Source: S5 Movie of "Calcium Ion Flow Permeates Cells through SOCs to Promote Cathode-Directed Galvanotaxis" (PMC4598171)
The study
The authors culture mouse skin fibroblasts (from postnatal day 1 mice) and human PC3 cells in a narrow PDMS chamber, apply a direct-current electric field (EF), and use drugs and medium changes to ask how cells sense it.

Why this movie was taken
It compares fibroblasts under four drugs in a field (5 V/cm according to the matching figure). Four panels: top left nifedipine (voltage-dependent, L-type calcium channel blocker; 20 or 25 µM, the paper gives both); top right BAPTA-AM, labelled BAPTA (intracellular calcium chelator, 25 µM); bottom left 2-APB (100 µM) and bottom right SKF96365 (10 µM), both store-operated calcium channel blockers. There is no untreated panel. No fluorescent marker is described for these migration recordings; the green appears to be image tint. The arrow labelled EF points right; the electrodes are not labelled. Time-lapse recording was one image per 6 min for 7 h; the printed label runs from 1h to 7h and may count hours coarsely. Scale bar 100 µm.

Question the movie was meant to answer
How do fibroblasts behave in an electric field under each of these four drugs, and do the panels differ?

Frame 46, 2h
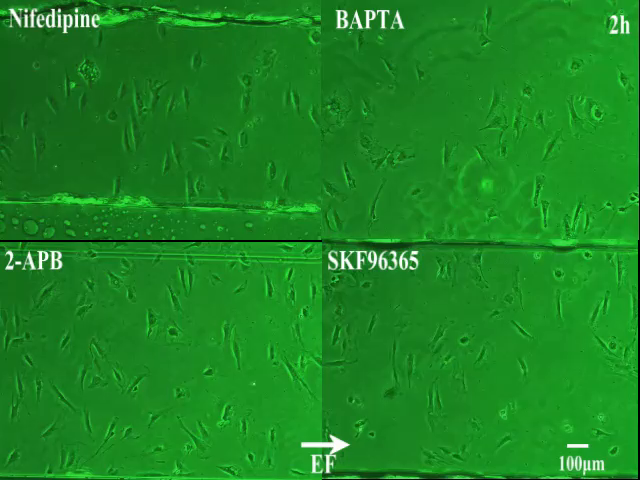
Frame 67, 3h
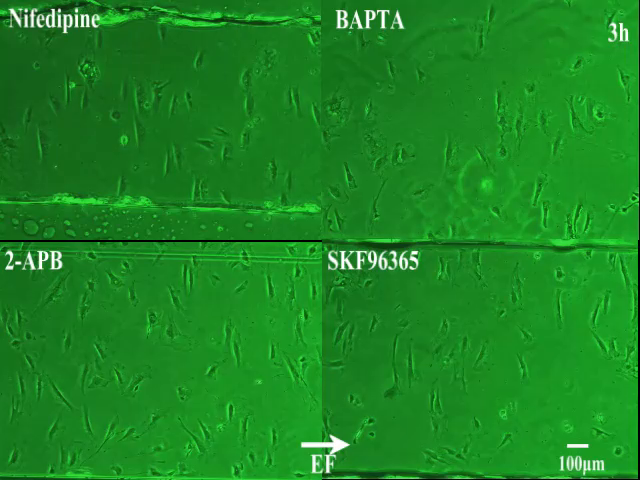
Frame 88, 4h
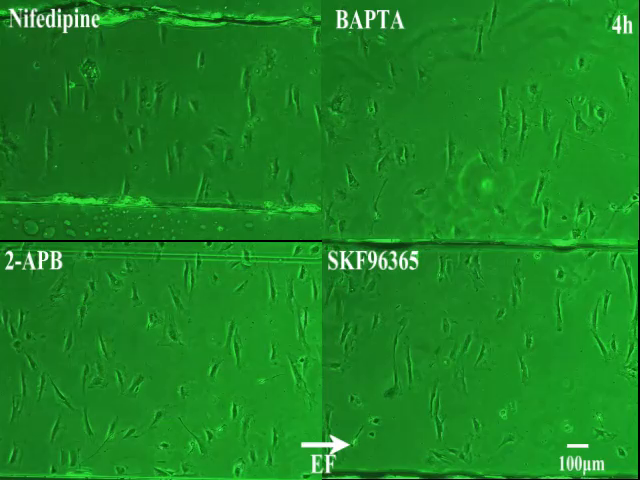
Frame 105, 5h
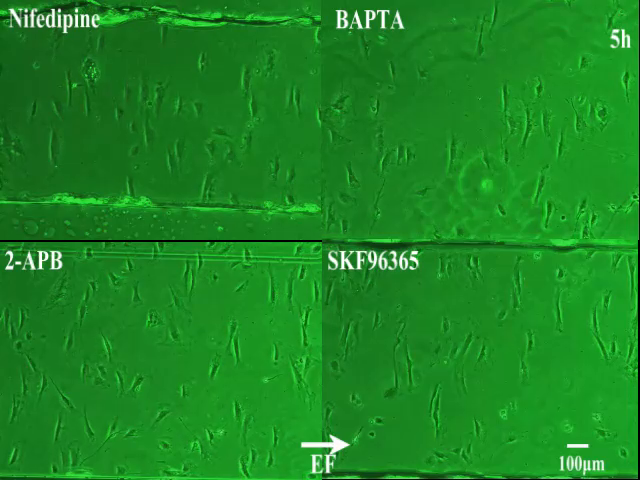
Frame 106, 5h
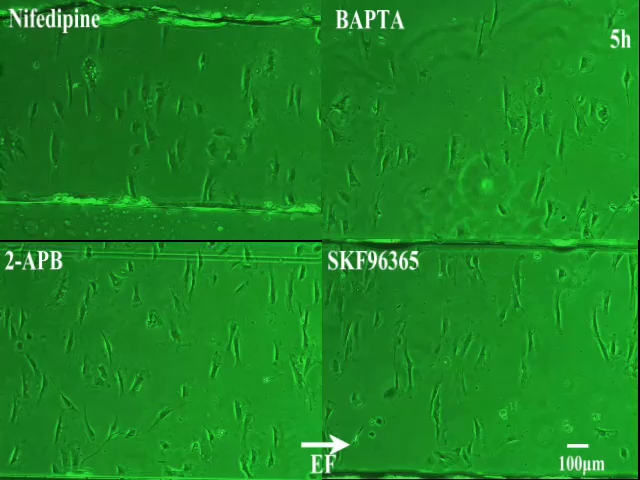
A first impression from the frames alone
Cells set the perpendicular axis without making the directed step. Seen: SKF96365 cells turn across the field and end as strongly aligned as any panel, yet their net shift over hours is slight. Nifedipine and BAPTA cells with the same axis keep creeping in the arrow's direction. Single SKF96365 cells still shorten, lengthen, fan out and round up, so the shape machinery works. Inference: the field feeds at least two separable outputs. One is an axis cue that suppresses electrode-facing ends; the other is a polarity cue that makes one flank win. An axis cue needs no sign, but travel does, so this treatment may remove the sign while keeping the axis. General slowing is the main alternative.

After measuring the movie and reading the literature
Blocked fibroblasts turn across field but barely travel
In this movie, skin fibroblasts given SKF96365 still line up across the electric field (about 25 of 28) but travel along it about five times more slowly than cells given nifedipine or BAPTA, with 16 of 19 still ending displaced the normal way; the paper already reports both the kept alignment and the lost travel.

What cannot be tested comes first. No movie shows fibroblasts without a field, with or without SKF96365, and none reverses the field under the drug. Whether the field feeds two separate outputs, and whether store-operated channels are the cause, stays untested.

What can be seen is real. Fibroblasts in a steady field turn their long axis across it and creep sideways toward the cathode. In the SKF96365 panel about 25 of 28 segmented bodies ended within 20 degrees of perpendicular, inside the range of the other three drugs. The edge measure agrees. By body shape they got there more slowly: order 0.47 at frame 46 against 0.58-0.64 elsewhere.

Travel is a different matter. From frame 46, after a brightness step in this panel and with walls and debris steady, SKF cells moved 2.3 um/h along the arrow (n=19). Nifedipine cells moved 11.3 (n=22), BAPTA 12.7 (n=23) and 2-APB 6.2 (n=35). Kymographs agree. This is one field per drug; the paper's own SKF value is higher, about 5.4 um/h, and equal to its 2-APB value.

The strong inference, that the drug removes the sign, fails: 16 of 19 tracks ended along the arrow, or 14 of 17 once shifts below a pixel are dropped. Polarity is weakened, not erased. The main alternative, slowing, is partly right, since path length fell 42-48%. Among tracks of similar path length, displacement per path was 0.18 in SKF (n=9) and 0.55-0.73 elsewhere. Those groups are small and jitter hurts slow cells, so slowing is not excluded. A wider channel could lower the field by perhaps a quarter, far short of what the paper's dose curve would require.

Elsewhere the evidence is mixed. La3+ and Ni2+ cells align with almost no travel. Gd3+ cells travel little, but their measured alignment is weak. Untreated cells align and travel.

The source paper already has the result. Figure 4 plots lower speed, vector speed and cosine for SKF, and the Discussion says fibroblasts with blocked channels still lie perpendicular to the field, citing this movie. A 3T3 study had proposed at least two independent pathways, while osteoblast work found elongation calcium-dependent. What is left as new is small: alignment numbers for one field, and a count showing that direction survives. A no-field SKF control and a field reversal would settle steering against slowing.

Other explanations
1) General slowing with intact steering: 0.25. Test needed: SKF without field; not available. For: path 42-48% lower than nifedipine or BAPTA; jitter in slow cells would lower both displacement/path and cosine. Against: path-matched ratio 0.18 against 0.55-0.73 (small n); in the paper, SKF mean speed (about 7.5 um/h) is near the untreated no-field value (about 7.9), which points to lost field-induced acceleration rather than motor failure.
2) Sign removed, axis kept (the first reader's strong form): 0.08. For: mean cosine halved; 25% of 1-h steps backwards. Against: 16 of 19 along the arrow, velocity interval excludes zero, Fig 4 cosine about 0.56.
3) Weaker field in this panel: 0.05. Test needed: field measured in this chamber; not available. For: SKF channel about 222 px (1.06 mm) against about 170 px (0.81 mm) for nifedipine, perhaps a quarter less field at fixed current; SKF values (2.3 um/h, 0.46) resemble the paper's 0.75 V/cm point (about 2.5 um/h, 0.6). Against: that needs a roughly sevenfold drop; at 3 V/cm the paper plots about 6.7 um/h and 0.88. A higher magnification instead would make SKF slower still.
4) Tracking, drift or compression artefact: 0.02. The same tracker gives 11.3 and 12.7 um/h in nifedipine and BAPTA, near the published 12-13.5; it reads low for S1 (8.2 against about 11.8), SKF and Sr2+.
Alignment caused by time or walls instead of the field was not tested in fibroblasts; the paper treats it as a field response.

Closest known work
Nearest: PMC4598171, the source paper (opened): same cells, drug and movie; states the kept alignment in words and plots the lost travel. Left over here: alignment numbers for this field and the direction count, 16 of 19.
PMC3608730 (opened, keyword passages): 3T3 fibroblasts align perpendicular and move to the cathode; proposes 'at least two independent signaling pathways'; at 2.2 V/cm cells align and are biased without speeding up, and speed up at 5.5 V/cm. Same general idea; field strength and confinement, no drugs.
PMC2702840 (opened, keyword passages): osteoblasts elongate and orient perpendicular with time and voltage; migration and elongation/protrusion changes reported as calcium-dependent. Agrees on travel, differs on elongation.
PMC11231101 (opened, keyword passages): cites bronchial fibroblasts that orient perpendicular and move to the anode, TGF-beta dependent.
PMC10452584, PMC3397927, PMC10761046, PMC12193095: search results only, not opened.

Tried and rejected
Stage drift in the SKF panel: rejected. The 2-APB line registration gave shifts up to 5 px, but those horizontal lines do not constrain x. First registration call failed on a software argument. Tracks including debris gave SKF 2.08 px and 83% positive; removing static tracks changed little. Tracks from frame 1 gave the same low SKF travel, 3.09 px against 13.94, 10.11 and 7.46, though there nifedipine exceeds BAPTA. Sr2+ tracking disagrees with Fig 4, not used. S7 alignment too weak to use as a test. Wider-channel field drop judged too small. Two searches for older calcium-dependence papers did not return them.

